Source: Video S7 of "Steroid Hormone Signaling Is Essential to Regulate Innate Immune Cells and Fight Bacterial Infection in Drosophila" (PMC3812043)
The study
The authors ask whether the steroid hormone ecdysone acts directly on hemocytes, the macrophage-like blood cells of Drosophila, at metamorphosis. They express GFP in hemocytes with the HmlΔ-Gal4 driver, with or without constructs that block the ecdysone receptor, and film the cells live through the cuticle of prepupae and pupae.

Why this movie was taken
It looks at hemocytes in a living pupa alongside the activity of the heart. The discussion refers to a pupa about 20 h after puparium formation. The genotype is not given in the caption; it is probably a control with GFP in hemocytes (HmlΔ>GFP), no receptor block being mentioned. Single greyscale panel, 512 by 512 pixels; the bright signal is presumably this GFP. The film covers several minutes; frame interval and scale are not stated, and no clock or scale bar is visible in the first and last frames. Many frames in the file are repeats.

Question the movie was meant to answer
How do hemocytes in the pupa behave in relation to the heartbeat?

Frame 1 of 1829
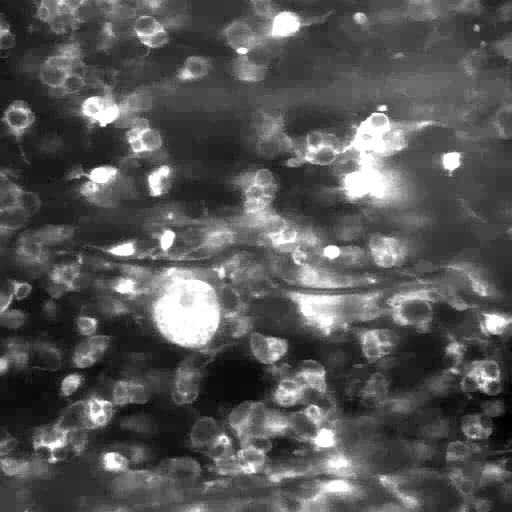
The hemocytes are the macrophages of an open circulation: the heart, a contractile tube under the dorsal midline, drives hemolymph through the body cavity, and blood cells can either ride that flow or adhere to tissues and crawl. At metamorphosis, ecdysone triggers breakdown of larval tissues, and in other work pupal hemocytes become motile and engulf the debris. The study asks whether they need to sense the hormone themselves. This movie tests how far the beating heart, rather than their own motility, moves them.

The hemocytes here look like active phagocytes. Many have GFP-bright cytoplasm pressed into thin rims around one or several large dark vacuoles, probably holding engulfed remains, although no cargo is labelled. Smaller, compact cells shine more evenly and probably carry less. Several extend thin processes or trailing tails, which suggests attachment or crawling, and others sit in clusters. The much larger, round, bright cell with a dimmer spot could be a freed larval fat body cell or a nephrocyte; its signal may be autofluorescence. The dark strand running lengthwise beside it may be a trachea, or a structure alongside the heart. The heart wall cannot be identified with confidence, and one frame cannot reveal beating, flow or migration.

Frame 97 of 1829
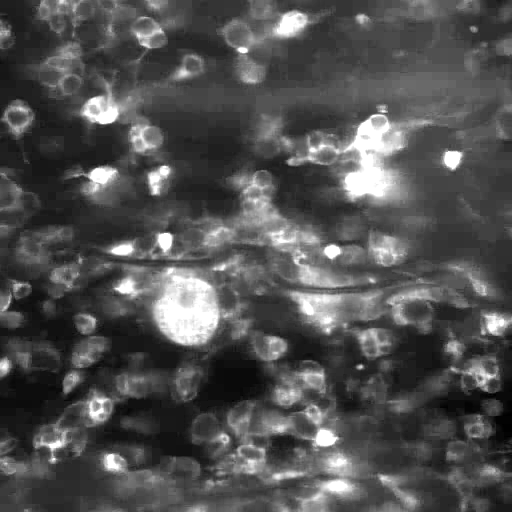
Most hemocytes here are holding on rather than riding the hemolymph. The vacuole-filled cells and clusters keep nearly the same places and neighbours, and the large round cell and the dark strand beside it barely shift. Adhesion to tissue or to each other probably anchors them against any flow.

Their edges are still active. One vacuolated hemocyte, with only a short stub at first, now has a long thin process reaching toward the cells below. A bright neighbour nearby raises branched projections, and the tailed cell at the upper edge has its body displaced slightly away from its starting place. Such gradual, cell-by-cell changes fit actin-driven protrusion better than bulk transport, although slight focus drift could reveal or hide thin processes. The fine strand beneath the large round cell fades, by retraction or by leaving focus.

No coordinated heartbeat-like displacement is apparent, but a beat could fall between the sampled moments, so the heart's influence remains open.

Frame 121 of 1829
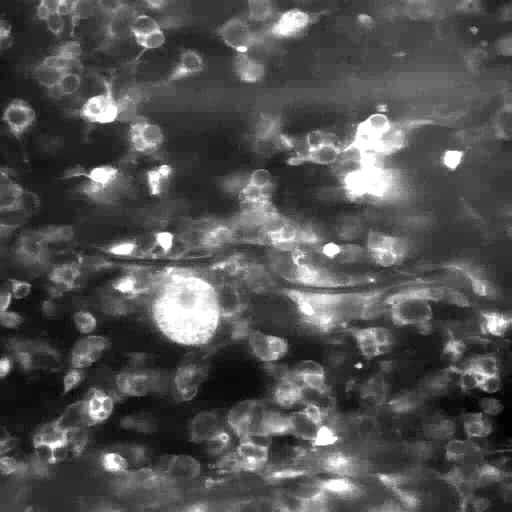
The first pulses reach the hemocytes' surroundings, and the cells hold on. Three times in quick succession the large round cell is drawn toward the dark strand and drops back, each pull a little larger than the last, while the bright tissue below the strand's other end dims and recovers in step. The excursion reaches about a tenth of the cell's width. Such fast, coordinated movement is not crawling; it suggests contraction of the heart or of a nearby muscle, which one short run of pulses cannot tell apart. The vacuole-filled cells and clusters keep their places and neighbours, so the pulses do not wash them away.

The other change is at cell edges. The long process of the vacuolated hemocyte in the upper group ends as a short stub, and its bright neighbour has fewer visible branches. Both looked longer until late in the interval. Fast retraction of thin, exploratory protrusions is possible, but other cells sharpen or blur at the same time, so a small change in tissue depth could explain it too. This weakens my earlier preference for actin-driven outgrowth. No cell has clearly crawled to a new site.

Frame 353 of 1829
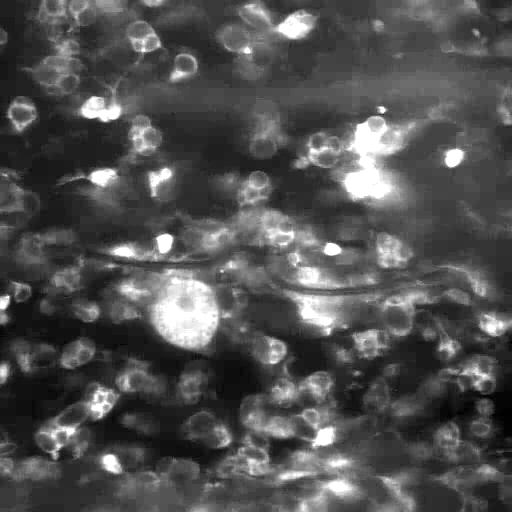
The hemocytes are now visibly remodelling, each on its own course, which points to their own cytoskeleton rather than to pumped hemolymph. The changes build up gradually and differ in direction: the ring-shaped cell beneath the right end of the dark strand shifts a little and lengthens, while a vacuolated cell to the left of the large round cell moves a short way the other way. This restores some weight to active, actin-driven motility, though the cells make only short moves and mostly keep their neighbours.

Below the large cell, a small bright hemocyte loses its distinct outline and comes to lie as a crescent against a dim, round neighbour. It may be spreading over it, an early step in engulfment, but overlap in depth could look the same. Several phagocytes in the upper group show their vacuoles more clearly, probably through rotation or focus rather than new uptake.

The pulses of the last interval do not recur at any sampled moment. The large round cell instead sinks slowly away from the strand, and its lower edge tapers to a blunt point, as if the tissue were gradually relaxing or an attachment were pulling on it.

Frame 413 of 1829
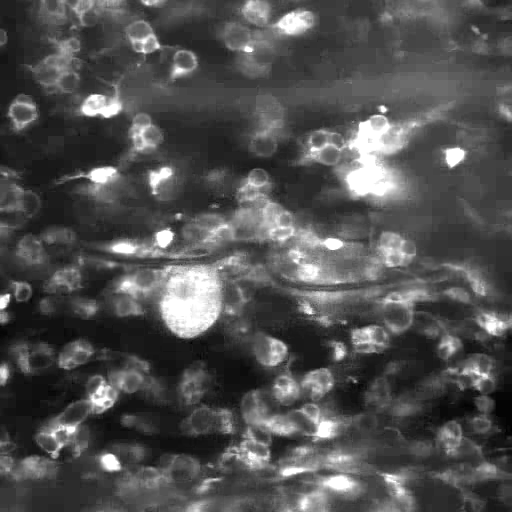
The pulling returns after a quiet spell, now stronger. A brief small tug comes first; later the large round cell rises against the dark strand in two steps, narrows and loses its tapered lower tip. The strand shifts slightly and the bright tissue below its other end largely disappears, probably because it is carried up with the strand and partly out of focus. This is too sudden for crawling. Together with the earlier run of pulses it suggests intermittent contraction, by the heart or a nearby muscle. Moving with this tissue makes a pericardial nephrocyte, which lies along the heart, a better guess for the large cell than a freed fat body cell: in other work pupal fat body cells lie loose in the hemolymph [PMC6113741].

Most hemocytes scarcely respond, so they are probably anchored to tissue that the contraction does not pull. Their own changes came earlier and more gradually: the bright upper-right cluster shows a longer process, and a compact cell near it becomes angular, consistent with active protrusion, though depth changes may contribute.

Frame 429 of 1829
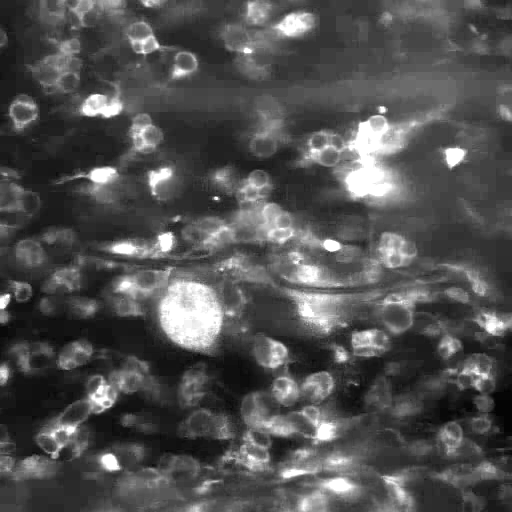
The tissue beside the dark strand now relaxes and contracts again, so the pulls come as repeated strokes, and this is probably the heartbeat. The large round cell drops away from the strand, broadens and regains its tapered lower tip. It then snaps back against the strand into almost the same narrow shape, and drops away again by the end. The bright tissue below the strand's other end returns with each relaxation and dims in between, as expected if the wall carries it in and out of focus. Two cycles do not give a rate, and a rhythmic muscle remains possible.

The large cell follows every stroke, which strengthens the pericardial nephrocyte guess; its taper, which I had read as slow shaping, is better explained as its relaxed, stretched state.

Hemocytes touching the strand are nudged or slightly deformed, including the compact bright one above the large cell. The vacuolated cells farther away barely stir, and none is swept off, so adhesion apparently withstands each stroke.

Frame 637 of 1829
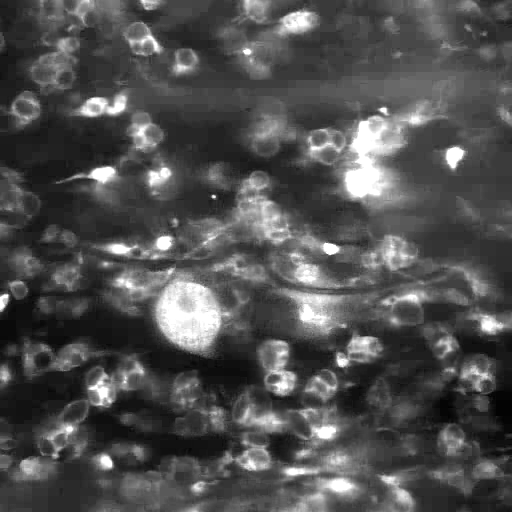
The heart appears to rest for most of the interval, then begins to pull again. After a few small tugs the large round cell settles and stays relaxed, with the tissue below the strand bright. Late on, it is drawn about halfway toward the strand and held there over several sampled moments while that tissue dims, and is then released with a sharp lower taper. A pause fits other work, where the heart of newly formed pupae stops from time to time [PMC4989149].

The hemocytes had been moving well before this late pull. Beside and below the large cell, a hemocyte with a dim round body and a bright rim on one side elongates toward the vacuolated cell beneath it, closes the gap, and remains in contact. Its rim now more fully borders the dim body, consistent with either wrapping around a target or one hemocyte enclosing a large vacuole. In the upper group, the bright pair separates into two distinct cells, and the ring-shaped cell beneath the strand's far end shifts a little and becomes angular. These slow, differently directed changes without visible strokes strengthen the case for active motility, probably actin-driven, though depth shifts may contribute.

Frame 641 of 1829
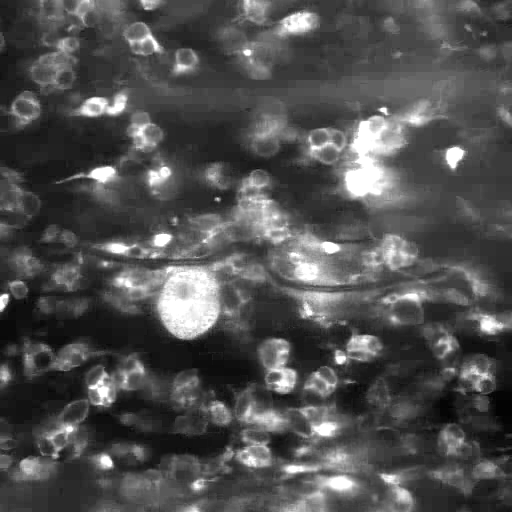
A full stroke follows the partial pull, so the heart is probably into a beating bout. In a single quick step, the large round cell is pulled up against the dark strand, narrows and loses its tapered lower tip, while the bright tissue below the strand's other end dims. This is the same contracted state as in the earlier strong strokes, reached far too fast for crawling. A bout after a quiet spell fits intermittent pumping, though the relaxation is not yet visible and a rhythmic muscle is still not excluded.

Hemocytes beside the strand are passively deformed: the compact one above the large cell flattens and tilts as the strand shifts. Farther below, the small bright hemocyte beside the dim round cell abruptly sharpens, probably because the stroke tugs its tissue into focus, so the pull may reach deeper than sideways movement suggests. The hemocyte with the bright one-sided rim and its vacuolated partner stay in contact, and no hemocyte is swept away. Attachment apparently lets these cells deform with the tissue without being carried into the flow.

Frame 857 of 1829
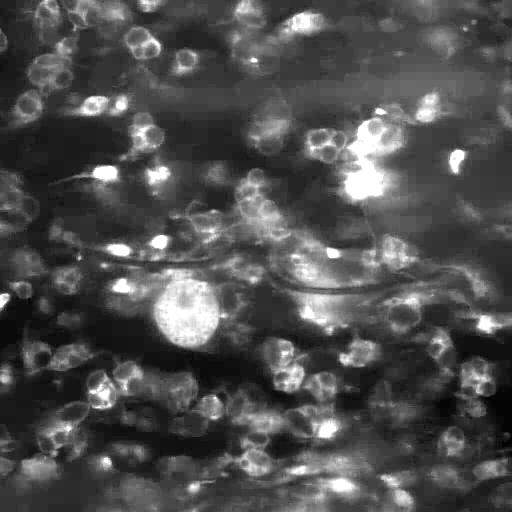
The beating bout winds down and the heart enters another quiet spell, leaving hemocyte motility as the main visible activity. The large round cell drops away from the strand, is pulled partway back once more, and swings out again with a tapered tip before settling; the tissue below the strand's other end brightens and dims in step. A long rest follows. Near the end, the cell rides slightly closer to the strand and gives two faint twitches with brief dimming of that tissue, probably an abortive bout.

The bright-rimmed hemocyte beside the large cell and its partner gradually shift together toward a vacuolated neighbour, nearly closing the gap, while a thin process emerges at their side. Close by, the small bright hemocyte rounds up and moves slightly the opposite way. Such slow, unlike movements probably reflect actin-driven crawling and adhesion between cells.

Beside the bright upper-right cluster, a branched streak gathers into a compact cell, so part of what I called the cluster's process probably belonged to a separate, spread hemocyte. The cells above the strand also resolve into vacuolated phagocytes, perhaps by a change in depth.

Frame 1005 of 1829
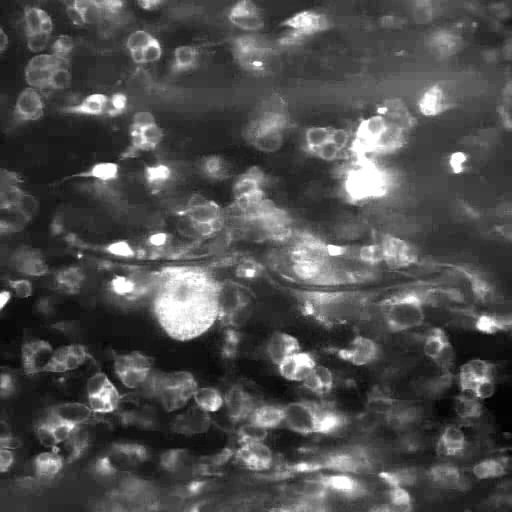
The heart probably stays at rest for most of this interval, then pulls on its surroundings again at the end. The large round cell keeps its relaxed position until, over several successive moments, it is drawn most of the way to the dark strand while the tissue below the strand's other end dims. This resembles the earlier strokes, but it builds more gradually, the cell barely narrows and it keeps a tapered lower end, so the pull is probably somewhat weaker than a full stroke.

During the quiet spell, the vacuolated partner of the bright-rimmed hemocyte beside the large cell creeps toward its neighbour and meets it, closing the gap noted earlier. This began well before the pull, which favours active crawling, though the late jolt may have added to it. They may be adhering; overlap in depth is also possible, and fusion or uptake is not shown. Beside the large cell, a slender bright hemocyte or process gradually appears, by extension or by entering focus. Farther away, most phagocytes keep their places and none is swept off, so attachment still resists the pull.

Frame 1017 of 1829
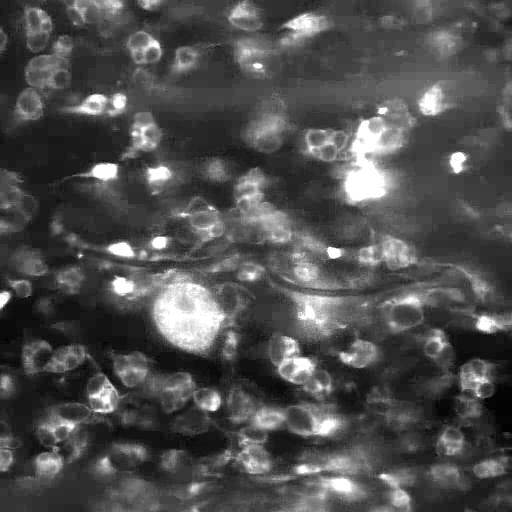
The tissue beside the heart is relaxing, and its release is graded, not abrupt. The large round cell sinks away from the dark strand in successive small steps, broadens and regains its tapered lower end, while the tissue below the strand's other end brightens again. The pull that preceded it built up just as gradually, so this was probably one slow, submaximal contraction and its release, without sign that recoil is slower than contraction. The cell ends slightly farther from the strand than in its resting position, and its taper returns last, as if an attachment were stretching it as it swings out.

Hemocytes touching this tissue move passively with it. The small bright one just above the strand shifts the same way as the large cell, and the one between the strand's two segments flattens and broadens. A vacuolated phagocyte above the strand shows its rings differently, probably through tilt or depth. The phagocytes farther away, including the cluster below, hardly change place, so coupling to the heart remains local and no cell is released into the flow.

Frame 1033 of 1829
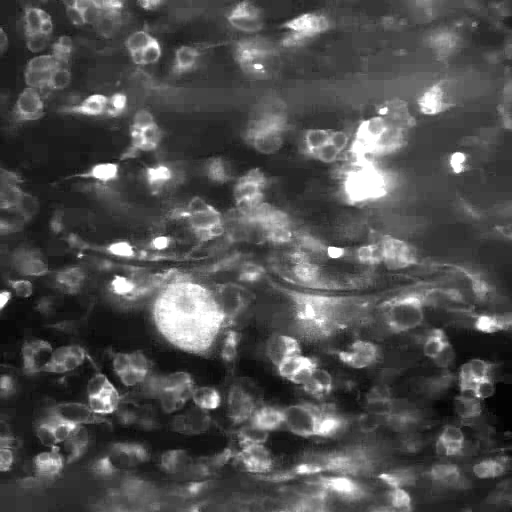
The heart now appears to be in a beating bout, with two full strokes in quick succession. Twice the large round cell is drawn up against the dark strand, narrows and loses its tapered lower tip, while the tissue below the strand's other end dims. Between strokes it sinks and rounds out without regaining its taper; after the second it swings out in one step to a tapered position. Release can therefore be as fast as contraction, and the taper probably marks the outward end of the swing. The repetition supports intermittent pumping and places the earlier slow pull at the start of this bout, though a rhythmic muscle is still possible.

The hemocytes do not visibly step along with the beat. Those beside the strand deform slightly, and one vacuolated phagocyte above it becomes more angular, but the bright-rimmed hemocyte beside the large cell and the clusters below keep their neighbours and contacts. Adhesion apparently holds them through consecutive strokes, and this short bout reveals no net migration.

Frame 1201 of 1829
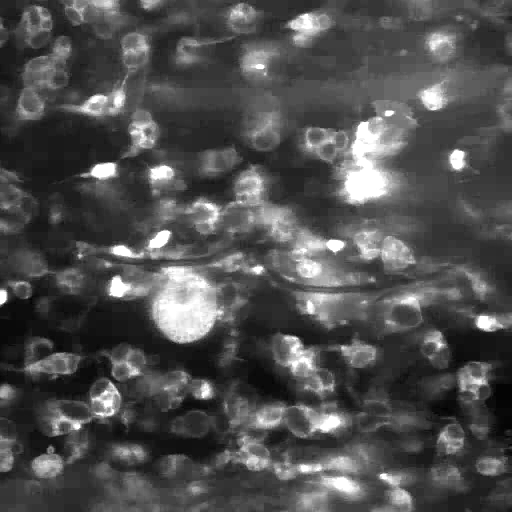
The hemocytes remain the main actors while the heart shows no full stroke at any sampled moment. In the upper left group, a round vacuolated phagocyte gradually turns and lengthens toward the bright pair below. A thin process then spans the gap, and the nearer cell of the pair stretches up to meet it. Lengthening from both sides suggests actin-driven protrusion and adhesive contact, though exchange between the cells is not shown. Nearby, another hemocyte's long process becomes clearer, while a compact cell above the strand becomes elongated and oblique. Below the large cell, to its left, a phagocyte becomes spindle-shaped and a thin link to its neighbour disappears. Depth may contribute to these changes.

The large round cell settles early into a rounder, untapered shape and shifts slightly closer to the strand at the end. Because the tissue below the strand's other end stays bright for most of this time, lost taper alone no longer reliably marks contraction; residual muscle tone or a changed attachment could explain it. The late shift may be a partial pull.

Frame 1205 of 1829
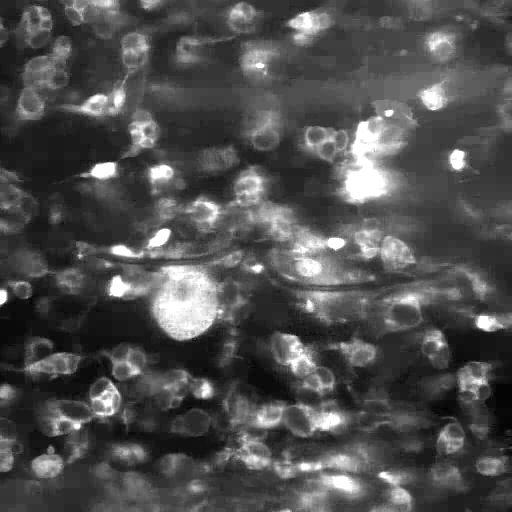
The tissue beside the heart tightens further, carrying the late shift in the last note most of the way to a full stroke. The large round cell rises closer to the dark strand but stays broad and rounded. The strand's other segment edges the same way, and the tissue beneath it dims strongly. The three changes share the pattern of earlier contractions, and the slow build-up resembles the gradual pull that opened the last bout, so this is probably the start of another bout rather than a drift of the cell itself.

Several hemocytes sharpen without changing place. In the cluster below the strand, a blurred lower member now shows clear vacuole rims, and a small cell between the strand's segments gains a distinct outline. A slight depth shift from the pull probably explains this, aided by image compression, so it is not evidence of new uptake. The link between the upper-left phagocyte and the bright pair persists, and no hemocyte is dislodged.

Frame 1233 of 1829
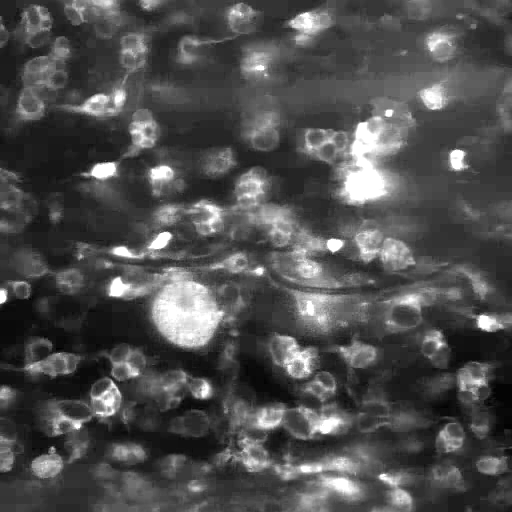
The heart's surroundings let go of the slow pull, then contract twice more and relax, so a beating bout is under way. The large round cell sinks from the dark strand in small steps and the tissue below the strand's other segment brightens. The cell is then drawn partway up, eases back, and is pulled up again to full height, narrowing and pointing slightly downward while that tissue dims, before both reverse. The order, a gradual first pull followed by quicker strokes, repeats that of the last bout. Because a blunt point can accompany the pull, taper is not a dependable sign of relaxation; the cell's position and the tissue's brightness are better guides. When relaxed, the cell bulges sideways toward a small bright spot, perhaps where an attachment holds it.

Near the strand, several hemocytes reveal vacuole rims, probably because the relaxing tissue shifts them in depth. In the cluster below, the lower member of the bright pair shows a clear vacuole throughout the later pull, so rotation or slow reshaping may contribute. In the upper left group, the process to the bright pair thins but persists. No hemocyte is carried away.

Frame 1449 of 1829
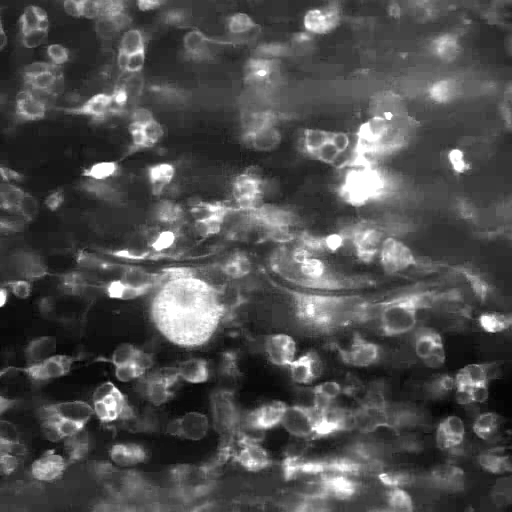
The heart's surroundings return to rest for nearly the whole interval, and the hemocytes keep rearranging on their own. The large round cell first sits a little closer to the strand than before the bout and slides slowly back, as if residual tension were fading. Only at the end does a small tug, with slight dimming of the tissue below the strand's other segment, hint at renewed activity.

In the cluster below the strand, the bright pair slowly stretches apart until only a narrow bridge joins the two vacuolated bodies. A separation this gradual, with the large cell still, fits two adherent cells pulling away from each other, probably by actin-driven crawling; division cannot be excluded but has no specific support. Below the large cell, the small bright hemocyte advances toward it by more than half its own width. Below and to the left, a thin link reappears between two neighbouring phagocytes, so such contacts can apparently be lost and remade.

In the upper left group, the phagocyte is elongated over a dim body, and the nearer cell of the bright pair has drawn in its arm. The thin process that persisted earlier is no longer distinct; retraction or a change in depth could explain this.

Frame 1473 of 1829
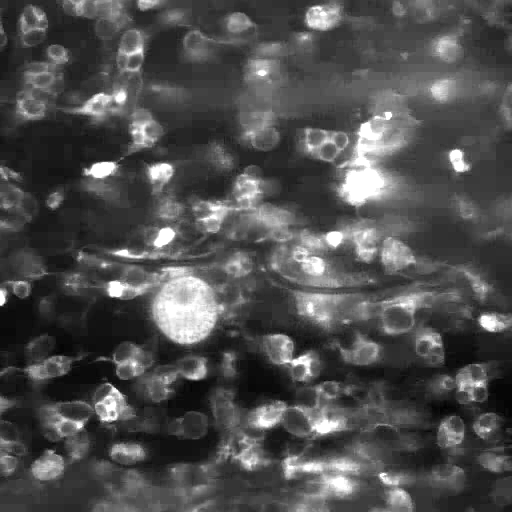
The heart's surroundings resume beating, with two full strokes separated by a brief relaxation. Each time the large round cell is drawn toward the dark strand, narrows slightly and points downward while the tissue below the strand's other segment dims. The first pull builds over successive moments and then releases; the second is quicker, and the cell has largely settled again by the end. Repetition after a quiet spell, opening with a slow pull, again fits intermittent pumping.

A new clue lies farther above the strand, where a dim hemocyte absent at first appears with the first stroke, fades as the tissue relaxes, returns with a clear rim in the second and blurs again. Because it reappears at almost the same place, it is probably attached to tissue that each beat moves in depth, rather than a cell passing in the flow. The beat's reach is therefore wider than sideways displacement suggested.

The bright pair in the cluster below keeps its narrow bridge, and no hemocyte is visibly dislodged.

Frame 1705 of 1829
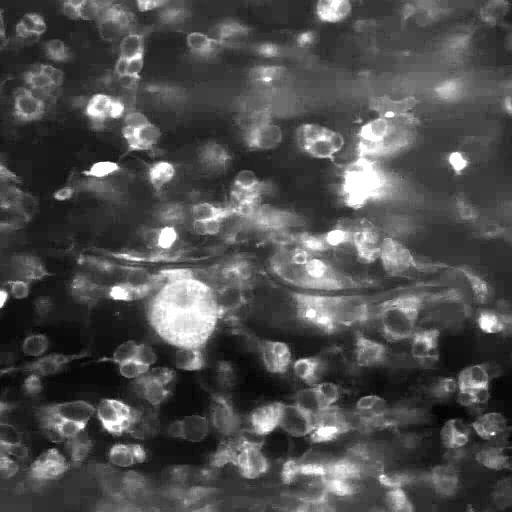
After one more stroke at the start, the heart's surroundings settle to rest, and the hemocytes break and make contacts without any visible beat. The large round cell broadens and stays relaxed at every later sampled moment, though brief strokes could be missed.

Just below it, the small hemocyte with the bright crescent, probably the one that first lay against the dim round cell, moves gradually away from its vacuolated partner until it abuts the large cell's lower edge. The dim round cell stays behind, so their earlier contact did not end in engulfment. The large cell hardly moves meanwhile, so this is probably active crawling; whether the two adhere or merely overlap in depth is unclear. In the cluster farther along, the narrow bridge between the bright pair thins and is lost about midway, leaving two separate, rounder phagocytes. That completes the slow pulling apart seen earlier and still does not show division.

In the upper left group, the bright pair keeps its trailing arm for half the interval, then loses it and becomes compact, as expected if the process retracts. These differently directed changes suggest short-range motility driven by actin and adhesion turnover, independent of each beat.

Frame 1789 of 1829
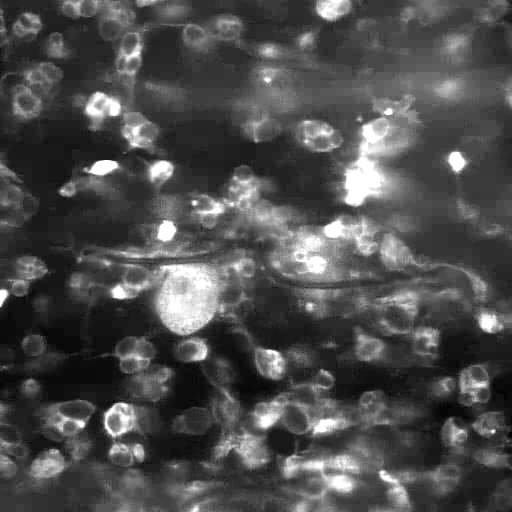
The heart's surroundings start beating again after the quiet spell. The large round cell stays relaxed at first, gives a brief tug, then rises gradually toward the dark strand and develops a blunt lower point. It settles partway and is drawn up twice more, narrowing in the last pull. The tissue below the strand's other segment dims with each pull, fitting another bout of intermittent pumping that opens slowly and continues with quicker strokes.

These strokes test the contact made in the last interval. The crescent hemocyte stays behind while the large cell lifts away, so a gap opens, closes as that cell settles, and reopens. The two are therefore not tightly bound; the hemocyte is probably anchored to other tissue.

Farther along, a phagocyte keeps its place while its compact bright neighbour blurs during the slow pull, sharpens again as the large cell settles, then fades and nearly disappears in the later strokes. Its recovery at the same site suggests that the strokes carry it in and out of focus with its tissue; no cell is seen travelling in the flow. The remaining phagocyte shows a clearer tail toward the large cell's flank, by extension or a change in depth.

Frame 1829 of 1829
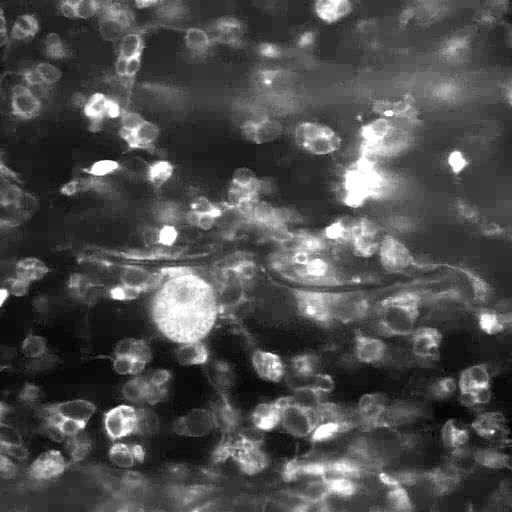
The heart's surroundings relax, and the beat leaves the hemocytes essentially where they were. The large round cell sinks away from the dark strand in one quick step, is drawn partway back with renewed dimming of the tissue below the strand's other segment, and then settles slowly, becoming broad and round. The bout therefore dies away through a weaker last pull, and the final drift probably reflects fading tension in the tissue. The crescent hemocyte hardly moves while the large cell settles back against it, closing the gap.

The compact neighbour that had nearly vanished beside the tailed phagocyte reappears in place early in the relaxation and stays visible, though fainter than before the bout. Its return supports the view that it was carried out of focus with its tissue. The tail beside it fades somewhat, so depth probably contributed to its earlier clarity too.

Over the movie, the beat tugs and tilts nearby hemocytes, but none is seen swept away. Their slower changes of contact and shape, including between beats, probably reflect adhesion and active motility.

